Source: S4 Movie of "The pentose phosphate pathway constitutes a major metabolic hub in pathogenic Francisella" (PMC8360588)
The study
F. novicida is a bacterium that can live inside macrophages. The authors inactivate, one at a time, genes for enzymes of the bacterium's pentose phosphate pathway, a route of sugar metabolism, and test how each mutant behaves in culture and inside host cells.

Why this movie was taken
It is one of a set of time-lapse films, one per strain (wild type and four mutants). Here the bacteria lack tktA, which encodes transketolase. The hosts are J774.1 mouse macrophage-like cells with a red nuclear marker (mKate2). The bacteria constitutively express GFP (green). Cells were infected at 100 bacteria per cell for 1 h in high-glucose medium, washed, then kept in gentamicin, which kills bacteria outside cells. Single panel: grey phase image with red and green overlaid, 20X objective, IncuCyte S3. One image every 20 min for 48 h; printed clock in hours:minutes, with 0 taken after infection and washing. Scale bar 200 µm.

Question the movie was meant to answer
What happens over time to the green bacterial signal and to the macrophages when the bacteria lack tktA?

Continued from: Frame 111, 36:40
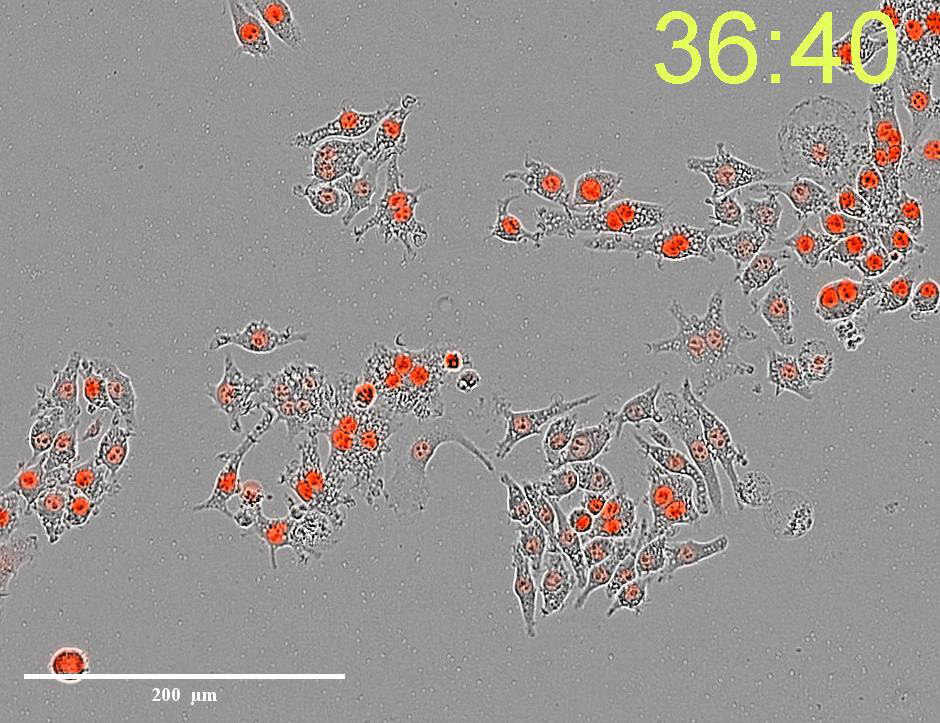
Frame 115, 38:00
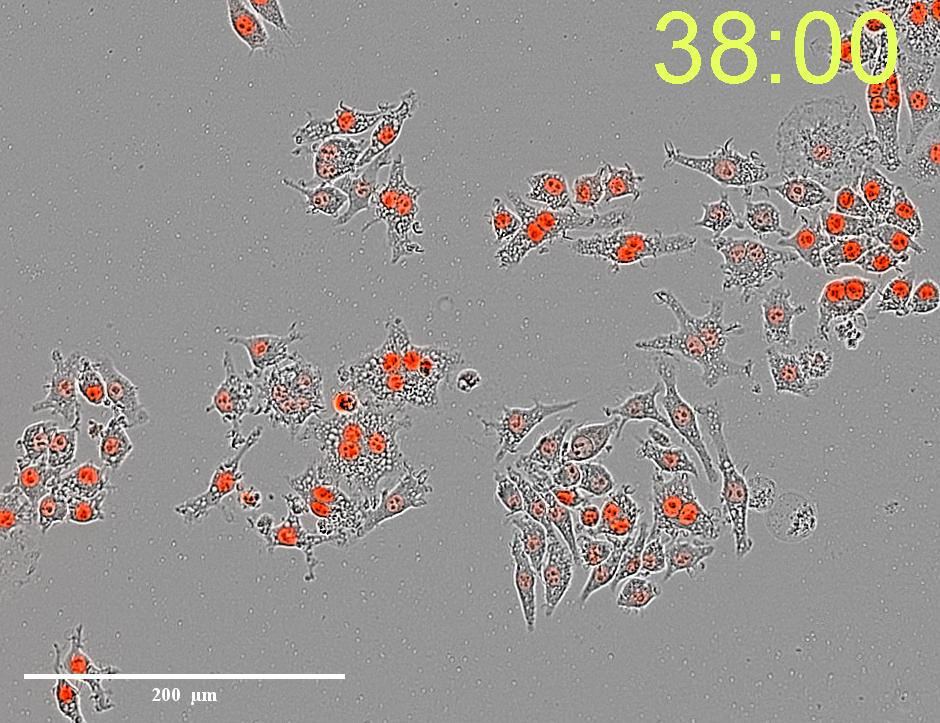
The macrophages are dividing and eating their dead, while the *tktA* mutant still shows no outgrowth: GFP remains undetectable at 38 hours among roughly 85 to 90 hosts. The isolated lower-left macrophage was mitotic, not dying; it was two cells by 37:00 and both have respread. The host above the elongated binucleate cells rounded at 37:00, split by 37:20 and has flattened as a separate pair.

One three-nucleus macrophage probably engulfed the corpse at its edge. The bright-rimmed body lay outside at 37:00, then appeared as a dark object beside the nuclei at 37:20 and has stayed there, so uptake took about 20 minutes and a multinucleate cell can apparently still phagocytose. The corpse between the two multinucleate cells remains at the surface.

The crawling macrophage passed the corpses and settled beside a binucleate cell, which weakens my guess that they attracted it. Of the two sister pairs born at 36:00, one stays apart, but the lower pair's nuclei came together by 37:00 and now share one outline. Those daughters had looked separate, so they probably stayed joined by a bridge or refused to part; simple overlap is less likely after an hour.

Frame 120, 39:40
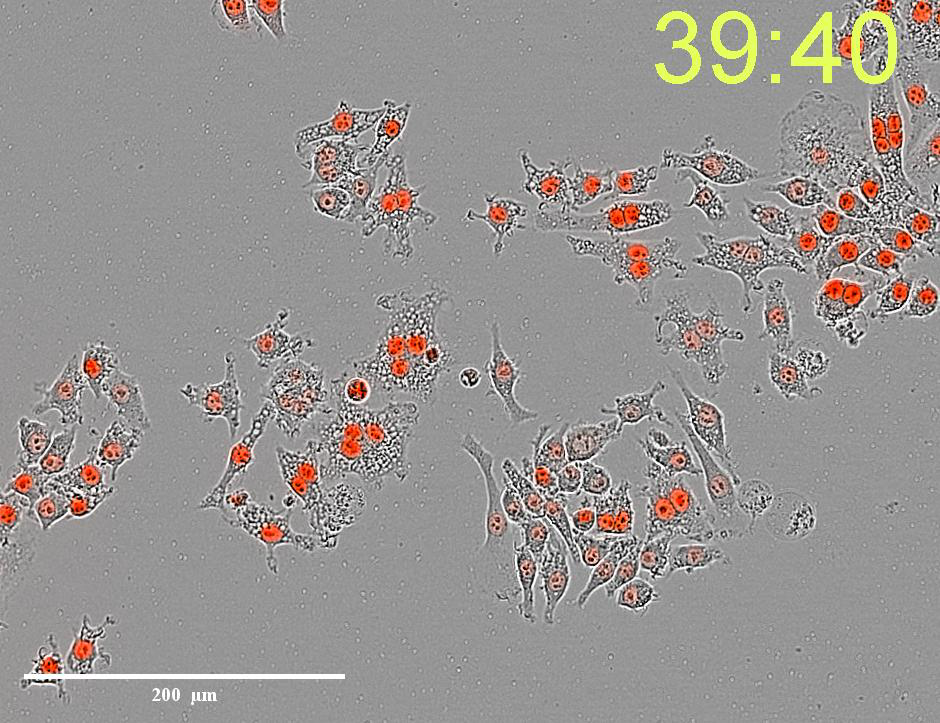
The macrophages spend this interval moving rather than dividing: I see no clear mitosis, and hosts stay near 88. The crawling macrophage had not settled beside the binucleate cell, as I said at 38:00. It left at about 30 to 35 µm per 20 min and reached the lower cluster's edge by 38:40. It then slowed, turned and ran down that edge, while the neighbour it met polarised and moved out toward the three-nucleus cell. Contact may have repolarised both, as in contact inhibition of locomotion, but one encounter cannot show that.

The upper elongated macrophage slid about 50 µm with its nuclei still paired, strengthening the case for one binucleate cell. The dark body kept pace with the three-nucleus cell's nuclei, which supports engulfment.

The lower-left binucleate cell drew away from a granular body without mKate2. This is probably the ghost the floating clump left there at 23:40: it has stayed beside these cells since, and after some 16 hours in contact they have still not cleared it. GFP stays undetectable, so *tktA* mutant outgrowth is still absent at 39:40.

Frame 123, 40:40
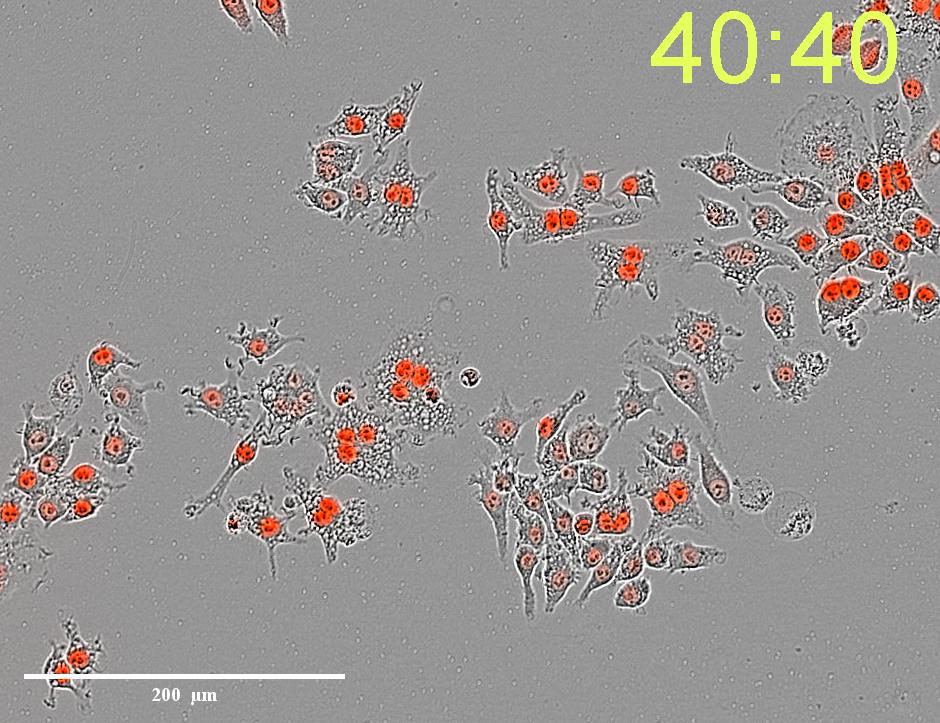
The macrophages are still turning over, while the *tktA* mutant shows no outgrowth: GFP remains undetectable at 40:40. Division resumed at upper right, where a host was round with diffuse mKate2 at 40:20 and a pair by 40:40. Death continues too. At the top of the left-hand group, a macrophage became pale and granular by 40:20 and had almost lost nuclear mKate2 by 40:40. It is probably becoming a ghost through membrane rupture, without visible bacterial growth. The mKate2-bright corpse between the multinucleate cells shrank and lost signal from 40:00, so its proteins are probably being degraded or leaking out.

The cell that had headed toward the three-nucleus macrophage reversed: a broad lamella opened at its opposite end by 40:00, and it rejoined the lower cluster by 40:20. This weakens my contact-inhibition reading, because its outward polarity was brief. The binucleate cell that drew away from the granular body lies against it again.

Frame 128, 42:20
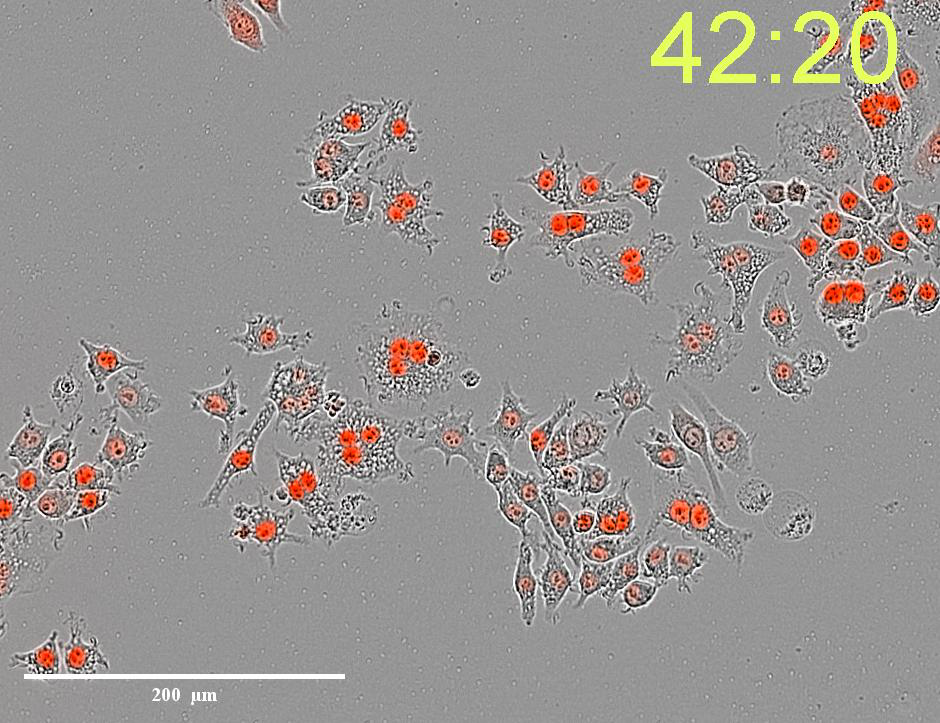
The macrophages are still dividing and moving normally, and the *tktA* mutant shows no outgrowth: GFP stays undetectable at 42:20. In the right-hand group, a dim-nucleus macrophage had become a large sphere by 41:40, elongated by 42:00 and is now two small round daughters, a mitosis finished in under an hour.

A macrophage at the lower cluster's edge shot out by 41:00, about 40 µm with a trailing tail. It then stopped against a three-nucleus cell and spread, so contact can also halt migration here. The upper-right multinucleate macrophage crawled roughly 45 µm with its nuclei grouped, so extra nuclei have not disabled motility.

The left-hand ghost has shrunk into a granular remnant without mKate2, which supports lysis. The corpse between the multinucleate cells has lost mKate2 and broken into vesicles, probably by secondary necrosis rather than uptake. The binucleate cell has again moved off the granular body, which stayed in place, so the two are separate, as expected for a dead ghost the cell has repeatedly covered but not engulfed.

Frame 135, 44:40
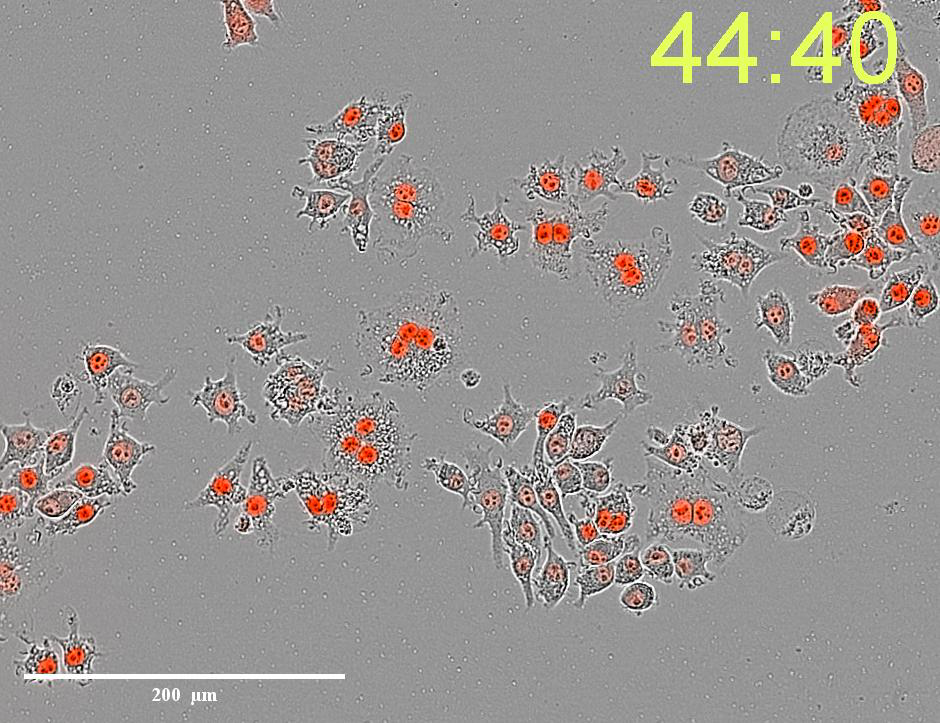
Multipolar division is now yielding separate cells among the hosts, while the *tktA* mutant still shows no outgrowth: GFP remains undetectable at 44:40. In the right-hand group, a binucleate macrophage lost its nuclear mKate2 boundaries by 43:00 and formed a large sphere. It had pinched into several lobes by 43:20, and by 44:40 about three unequal bodies appear to be spreading apart. This second apparent escape from complete regression supports my 36:40 reading. Such daughters probably inherit uneven chromosome sets, but nuclear mKate2 cannot show that.

Death continues in two forms. In the right-hand group, a macrophage that had a bright nucleus at 43:00 was swollen at 43:20 with mKate2 spread through its body, and by 44:00 the protein was gone except for a small remnant. That looks like rupture. Above the large binucleate cell of the lower cluster, an elongated macrophage instead contracted between 44:00 and 44:20 into a dark, granular body between two neighbours, an apoptosis-like collapse. Neither shows GFP.

The lower-left binucleate cell moved back over the granular body, which is now barely distinct; uptake or simple covering could explain this. The macrophage that stopped against the three-nucleus cell has left, so that contact halted it only temporarily.

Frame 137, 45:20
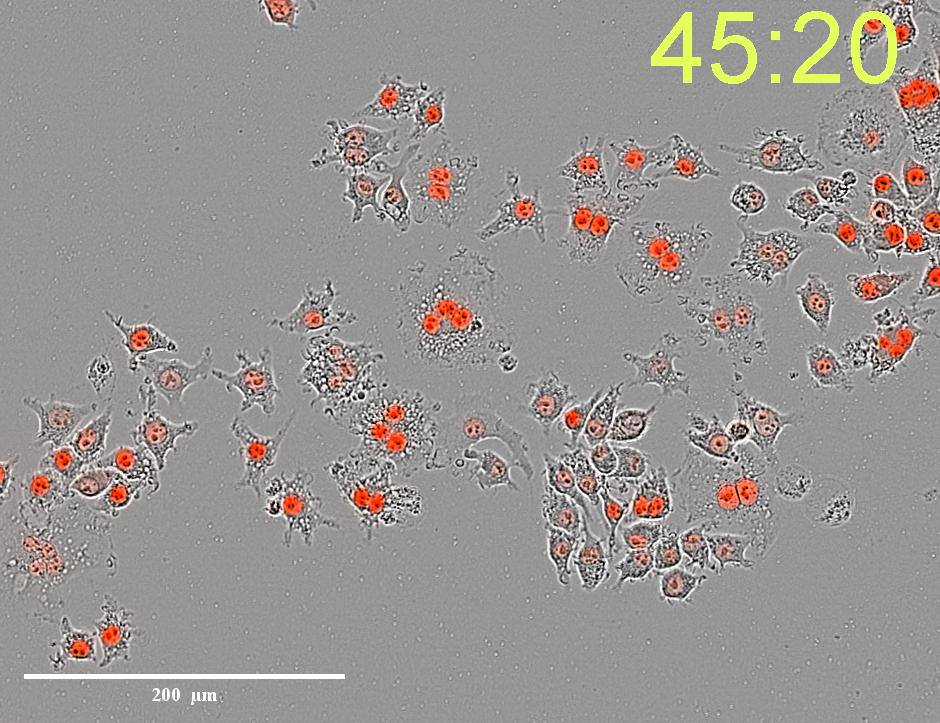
The multipolar division only partly separated, and the *tktA* mutant still shows no outgrowth: GFP remains undetectable at 45:20. In the right-hand group, one daughter has drawn away as an elongated cell whose mKate2 is becoming nuclear again. By 45:00, however, the other bodies had spread into what looks like one cytoplasm with at least two nuclei. That corrects my 44:40 reading of three bodies moving apart and resembles the 36:40 division. Probably one furrow completed while another regressed.

The collapsed macrophage above the large binucleate cell has compacted into a small, bright-rimmed sphere between its neighbours. This condensation without ghosting strengthens the apoptosis-like reading; uptake is not yet evident.

Motility persists. An elongated macrophage left the lower cluster, its nucleus moving about 45 to 50 µm in 40 minutes relative to its neighbours. It spread a thin, curved lamella around a smaller cell rather than stopping against it, so contact redirected rather than halted it.

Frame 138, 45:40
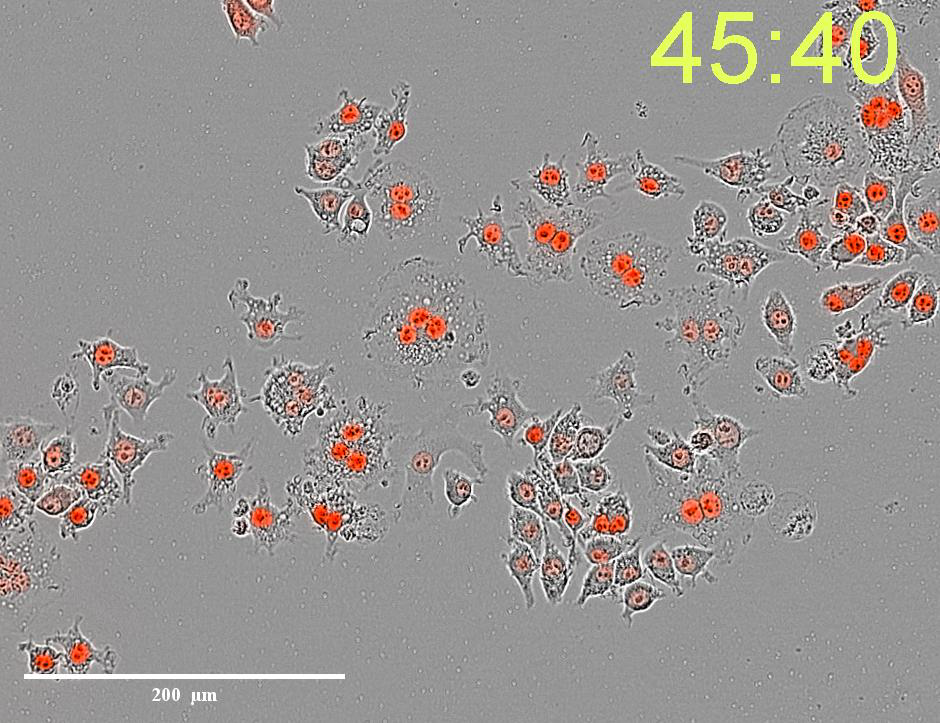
The *tktA* mutant still shows no outgrowth at 45:40: GFP remains undetectable. The hosts mainly remodel their shapes in this interval, and I see no division completed. The extra macrophages along the right edge came into view because the whole field shifted, so they are not new growth.

The macrophage that wrapped a lamella around a smaller neighbour is changing course. Relative to surrounding cells, its nucleus moved roughly 10 to 15 µm down the near side of that neighbour, while the lamella pulled back from the far side. The neighbour drew in its protrusions and became compact, with a clear gap between the two. Contact therefore redirected the migrating cell only briefly, and neither cell was engulfed.

In the lower cluster, an oval macrophage with diffuse mKate2 has become rounder, possibly entering mitosis. The granular binucleate cell left of the three-nucleus cell has contracted slightly; early mitosis or stress could explain this. The condensed sphere above the large binucleate cell persists between its neighbours, still without clear uptake.

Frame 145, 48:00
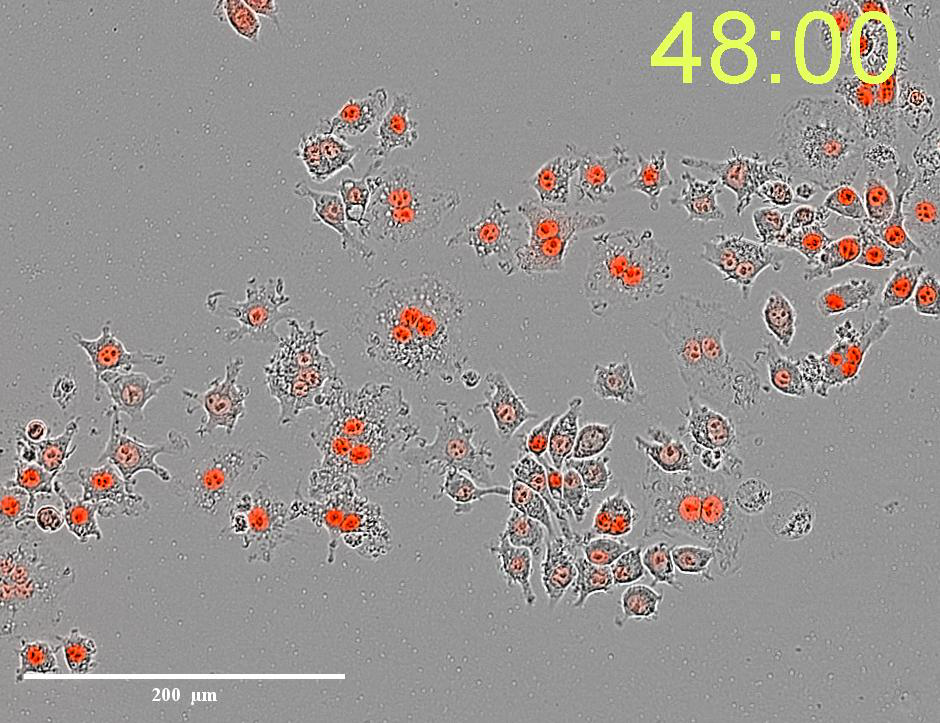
The movie ends with no *tktA* mutant outgrowth: after 48 hours GFP remains undetectable in a field of roughly 80 to 85 macrophages that grew from about 28. Several of them hold two or more nuclei, so nuclei outnumber cells. This fits failed net multiplication inside hosts, though poor entry or clearance could contribute, and GFP cannot show whether a few bacteria survive.

Late death nevertheless continues. In the lower-left group, two macrophages shrank from 46:40 into compact, bright-rimmed bodies that retain mKate2, which looks apoptosis-like. At upper right, an elongated cell collapsed between 47:40 and 48:00. Crowding, nutrient loss or accumulated mitotic errors are possible causes.

The granular multinucleate cell respread and the oval lower-cluster cell stayed single, so my suspicions of mitosis at 45:40 were probably wrong. An upper-centre binucleate host gained cytoplasmic mKate2 while keeping two distinct nuclei, suggesting slow nuclear leakage or reduced import rather than abrupt mitotic breakdown. The small cell released from the lamella sent a thin process to the lower cluster by 46:40 and remains attached.

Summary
J774.1 macrophages take up *F. novicida*, which in other work escapes the phagosome and multiplies in the cytosol, needing host carbon and biosynthetic precursors. Transketolase links glycolytic intermediates to nucleotide and aromatic precursors. Without *tktA*, the bacteria never produced visible outgrowth. One macrophage carried a small GFP spot from 00:00 to about 09:00; the spot did not grow, then faded, and that cell stayed alive to 48:00. Later specks were isolated and short-lived.

The hosts multiplied from about 28 to 65 by 26:00 and 85 by 35:20, then stayed near 80–90. They kept crawling, spreading and probably engulfing corpses. Many divisions were complete within an hour. From about 16:00 some apparently failed cytokinesis, and from 28:00 several binucleate cells entered multipolar mitosis, leaving large multinucleate macrophages or partly separated daughters.

Death stayed scattered. A few cells lost mKate2 as ghosts or by sudden leakage, as expected after membrane rupture; others condensed while retaining mKate2, which looks apoptosis-like. Late deaths continued to 48:00 without detectable GFP. A floating clump also carried off ghosts, so where a ghost lies does not prove where it died.

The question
Without *tktA*, the bacterial GFP signal does not rise over 48 h, and the macrophage population expands about threefold rather than collapsing. The 00:00, 12:00, 26:00, 35:20 and 48:00 frames show this. The readout can detect growth: in the companion wild-type film, GFP-filled macrophages are present by 12:00 and the bright GFP area then grows more than 50-fold by 48:00, and the *talA* mutant film shows even more.

The movie clearly answers what happens to the visible signal and the hosts, but only partly explains why. Failed intracellular multiplication is the simplest reading; poor entry, trapping in phagosomes, killing or weak GFP could contribute, and dividing hosts would dilute a static load. Host growth says little by itself, because hosts also multiply about threefold in the wild-type film, where most cells show no GFP. Attributing the result to *tktA* needs a complemented mutant and intracellular bacterial counts.

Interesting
1. Binucleate macrophages repeatedly entered multipolar mitosis (28:00–28:40, 29:20–30:40, 31:40–32:40, 33:20–34:00, 35:00–36:40, 43:00–45:20), sometimes releasing a daughter. Extra centrosomes are the likely cause, since tetraploid cells in other work divide this way (PMC3208627). I am fairly confident of the failed divisions, but not of any link to infection; multinucleate hosts are also present in the *talA* film. Test: image tubulin, centrosomes and membrane in uninfected and infected cells.

2. A three-nucleus macrophage apparently engulfed a corpse within about 20 minutes (37:00–37:20), and the dark body then travelled with its nuclei. Multinucleate cells may remain competent phagocytes. Confidence is moderate, since a body lying on top could look similar. Test: pH-sensitive corpse labelling with confocal imaging.

3. Host numbers plateaued after about 35:00 although open space remained. Failed cytokinesis adds nuclei but not cells, and one host died after about four hours of blebbing in a failed mitosis (30:20–36:00), so mitotic errors could contribute. Crowding, nutrient loss or a sublethal effect of surviving bacteria could too. Confidence in the plateau is moderate, because cells cross the field edge; the cause is unknown. Test: track lineages alongside uninfected controls, with medium replacement, caspase and membrane-rupture dyes, and bacterial plating.

